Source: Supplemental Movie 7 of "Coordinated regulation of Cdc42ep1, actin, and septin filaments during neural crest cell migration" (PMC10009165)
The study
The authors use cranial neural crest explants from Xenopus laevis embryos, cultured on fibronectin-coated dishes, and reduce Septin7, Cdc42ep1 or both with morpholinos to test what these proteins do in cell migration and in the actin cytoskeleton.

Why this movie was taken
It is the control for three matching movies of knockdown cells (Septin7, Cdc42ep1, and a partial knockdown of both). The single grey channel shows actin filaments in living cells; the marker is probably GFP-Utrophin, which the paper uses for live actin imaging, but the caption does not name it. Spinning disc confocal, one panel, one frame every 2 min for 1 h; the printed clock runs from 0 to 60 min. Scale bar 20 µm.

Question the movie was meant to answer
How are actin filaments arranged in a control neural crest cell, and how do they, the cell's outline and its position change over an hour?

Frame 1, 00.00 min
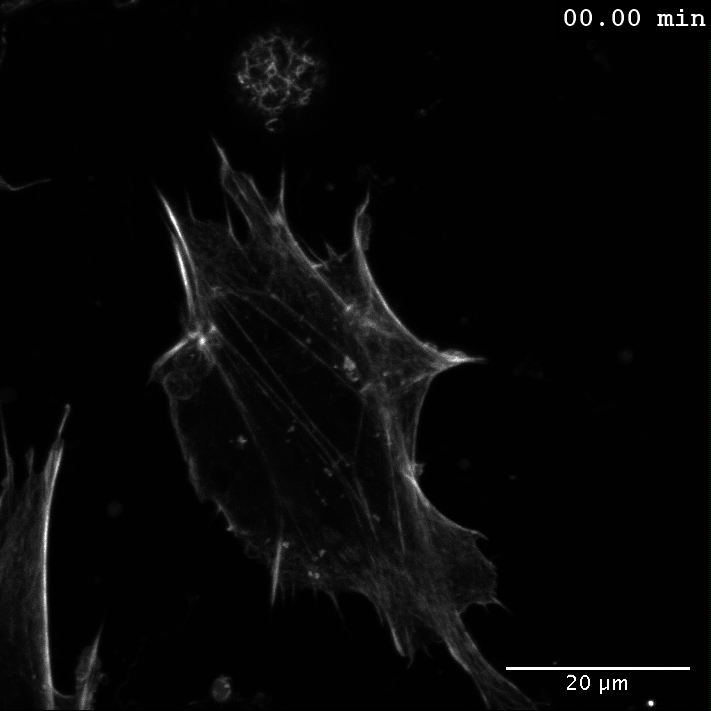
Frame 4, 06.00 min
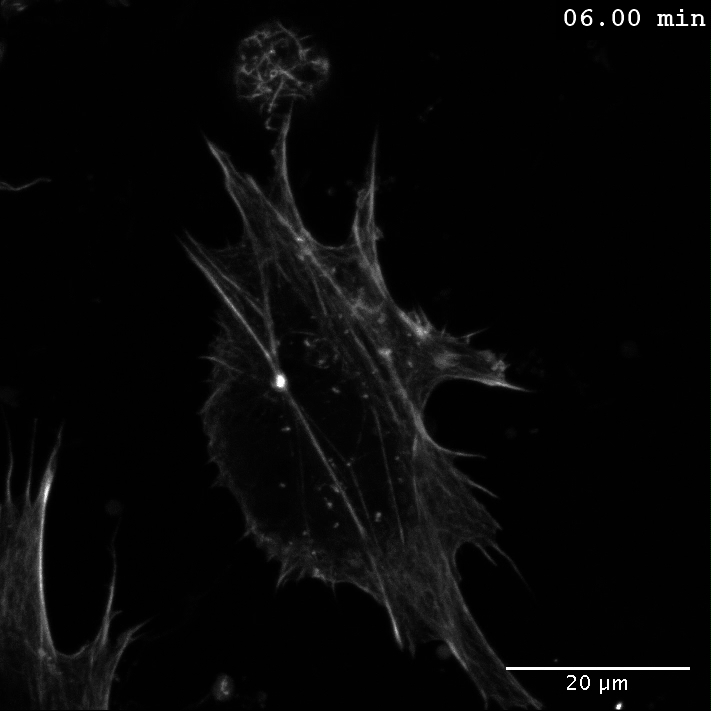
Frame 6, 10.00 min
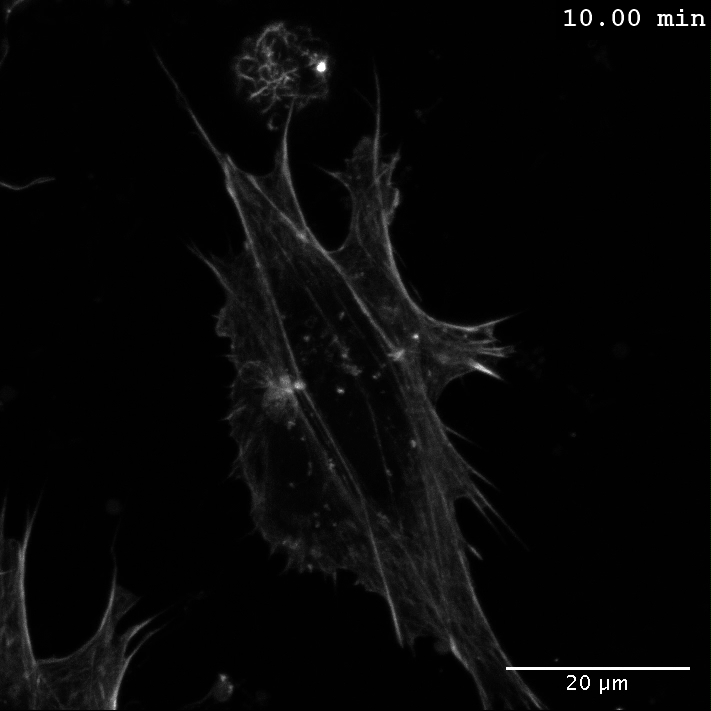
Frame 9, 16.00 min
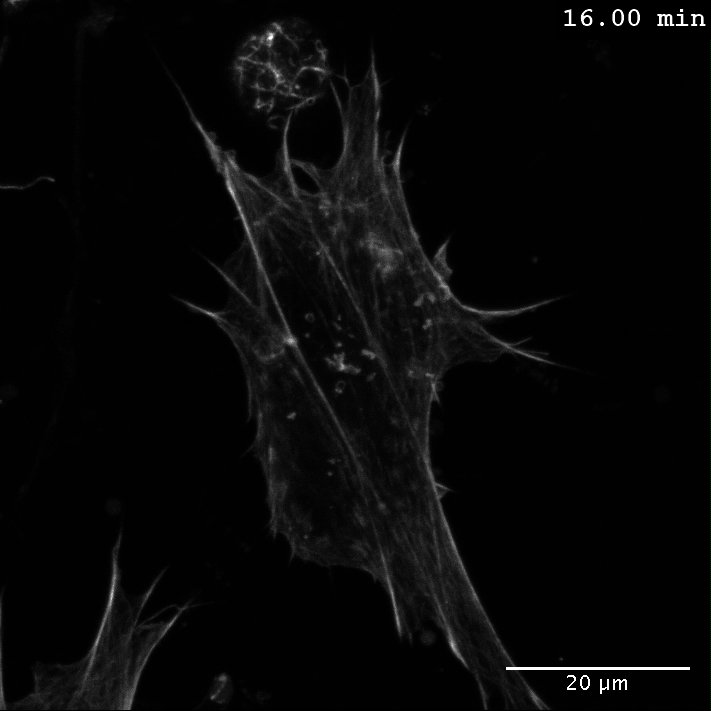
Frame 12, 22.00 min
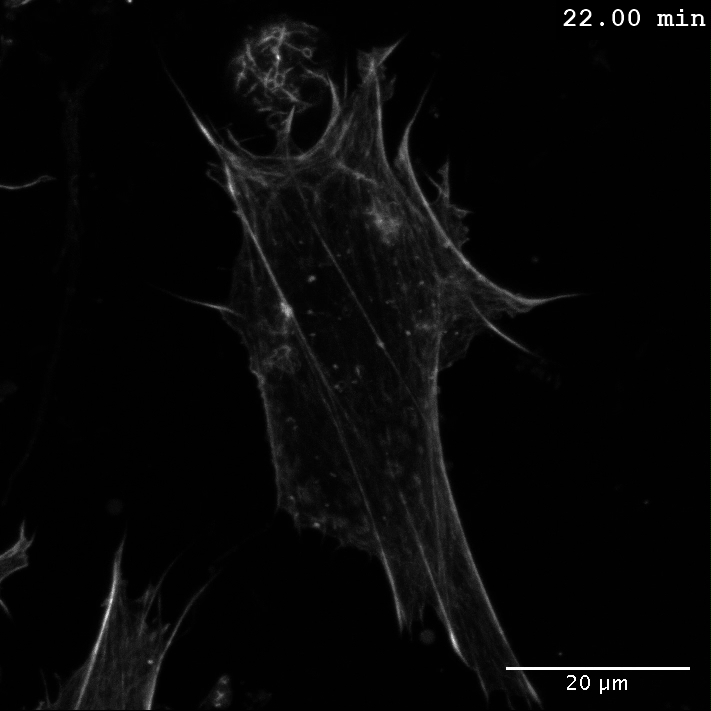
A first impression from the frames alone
One actin node appears to persist for the hour and reverses direction when the tail loses its anchors. Seen: a bright node is present in nearly every frame. It moves inward by 6 min, drifts toward the upper end until about 34 min, slides toward the tail until about 46 min, then turns upward again from 48 min as the tail comes in. Cables meet it from several sides and change partners. Inference: it may be a mobile, non-adhesive junction whose position reports the balance of tension between front and rear bundles. Its timing matches the tail's release but does not prove the cause. Septins or Cdc42ep1 might help hold such a junction together; this movie cannot show that.

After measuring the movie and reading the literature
A roaming actin knot joins the cell's cables
In one crawling neural crest cell, a bright knot of actin where several cables meet can be followed for an hour and reverses direction twice, at about the times when cables around it form, shorten or come loose; whether the cables pull it was not tested.

What is missing comes first. That cables pull this knot would need cable cutting or tension, myosin and adhesion markers; this movie has one actin channel and one cell. Cause is untested.

A migrating cell is pulled by bundles of actin. In this control Xenopus neural crest cell several bundles meet at one bright knot on the left flank (1 knot, 1 cell). An unseeded minimum-cost tracker chose it as the most persistent bright spot and agreed with hand marking in 28 to 31 of 31 frames, depending on settings. It ranks in the top seven of about 200 spots in every frame, and a stuck fibre shows no matching drift. A simpler tracker lost it, it looks double at frames 5-6 and 16-18, and frames are two minutes apart, so quick replacement remains possible.

It moves inward in the first 6 min; upward with the cell body until about 30 min; tailward, clearly from 38 to 48 min, while the cell advances; and upward 9.3 µm at 48-60 min. The doublet blurs the first turn to 28-38 min. The first reader's description is essentially right.

Some cable events fit. The inward jump follows loss of a side cable. The tailward run follows a new flank cable that shortens from 21 to 9 µm. The last turn coincides with fast tail retraction, a brighter upper cable and a stretching flank cable. Others do not fit. The flank cable's lower end jumped about 7 µm at 42 min with no reversal; the tail was creeping in for several minutes before the turn; and the upper cable was bright at 2-6 min while the knot moved away. A break in the tail cable at 48 min is suggested by eye but not by the line trace.

My best reading, at 55-60%, is a joint moved by the balance of pulls. Simple transport explains 10-32 min as well. Round actin shells, probably blebs, often abut the knot, so a bleb neck is a live companion or rival.

None of 4 other movies opened shows an hour-long knot; the partial double knockdown shows shorter-lived cable junctions. Nothing follows about septins.

The paper prints this cell in Figure 6, knot included, but discusses fibre orientation. The nearest paper opened describes long-lived moving actin nodes after Latrunculin A. In nine searches I found no hour-long stress-fibre hub in an untreated neural crest cell. It is a new case of a known kind.

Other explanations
(a) Passive transport with the cell body. For: at 10-32 min node and centroid rise together (10.8 and 8.8 µm). Against: at 38-48 min they move in opposite directions. 15% as the whole account; likely for 10-32 min. (b) A sliding rear adhesion or podosome-like cluster. For: bright, compact, cables end on it. Against: two reversals, 42 µm path; the flank cable has its own distal end elsewhere. Fig S2 shows phosphotyrosine mainly at fibre ends but has no comparable node, so adhesion at the node is untested. 10-15%. (c) Successive different bright spots. For: doublets at frames 5-6 and 16-18, the tracker changing spot at 16-17 under one setting, 2 min gaps, and the simple tracker losing it. Against: the unseeded best path recovers it with strength never below 59. 15-20% for at least one replacement. (d) Neck of recurrent blebs or membrane folds: round actin shells of about 3-5 µm (judged by eye) abut the node in many frames (1-3, 5-10, 16, 20-24, 26), but shells also appear elsewhere in the cell (frame 4, frames 23-25), so the link is uncounted against chance. 15%, compatible with the main reading. (e) Drift, focus, display artefact: drift excluded; z unknown; below 3%.

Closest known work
Nearest paper opened: PMC5070803 (opened in part): moving micron-sized actin nodes linked by short filaments and lasting even hours, organised by formin DAAM1; same: mobile, long-lived, filament-linked nodes; differs: many nodes, after Latrunculin A with stress fibres lost, MEF/HeLa. PMC10009165 (opened): same cell and frames; reports fibre turnover and orientation, not the node. PMC5708734 (opened in part): sub-micron ventral cortical actin clusters acting as nodes; much smaller. Starts of abstracts only: PMC3749209 (local stress-fibre thinning and repair), PMC9561149 (stress-fibre force balance, caldesmon), PMC8610420 (long-lived treadmilling stress fibres with stationary internal adhesions). Recalled, not found in the searches and so not tested: laser-surgery work on connected stress-fibre networks. Left as new: one description of a single node at stress-fibre junctions, followed for an hour with two reversals, in one untreated migrating neural crest cell.

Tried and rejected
Simple nearest-neighbour tracking did not hold the node, so a minimum-cost path was used. Two debris spots were unusable as drift references. Automatic tail-tip values are wrong at frames 26, 30 and 31. A ridge trace did not show the cable break seen by eye at frame 25; it may route around a gap, so it is inconclusive and counts against claiming a break. Automatic flank-cable lengths at frames 16-18 are too short because the cable was dim. Not run: shuffled-frame null, count of blebs near the node against elsewhere, tracking of Movie 10 junctions by hand. Septin or Cdc42ep1 dependence: untestable with one cell per condition.

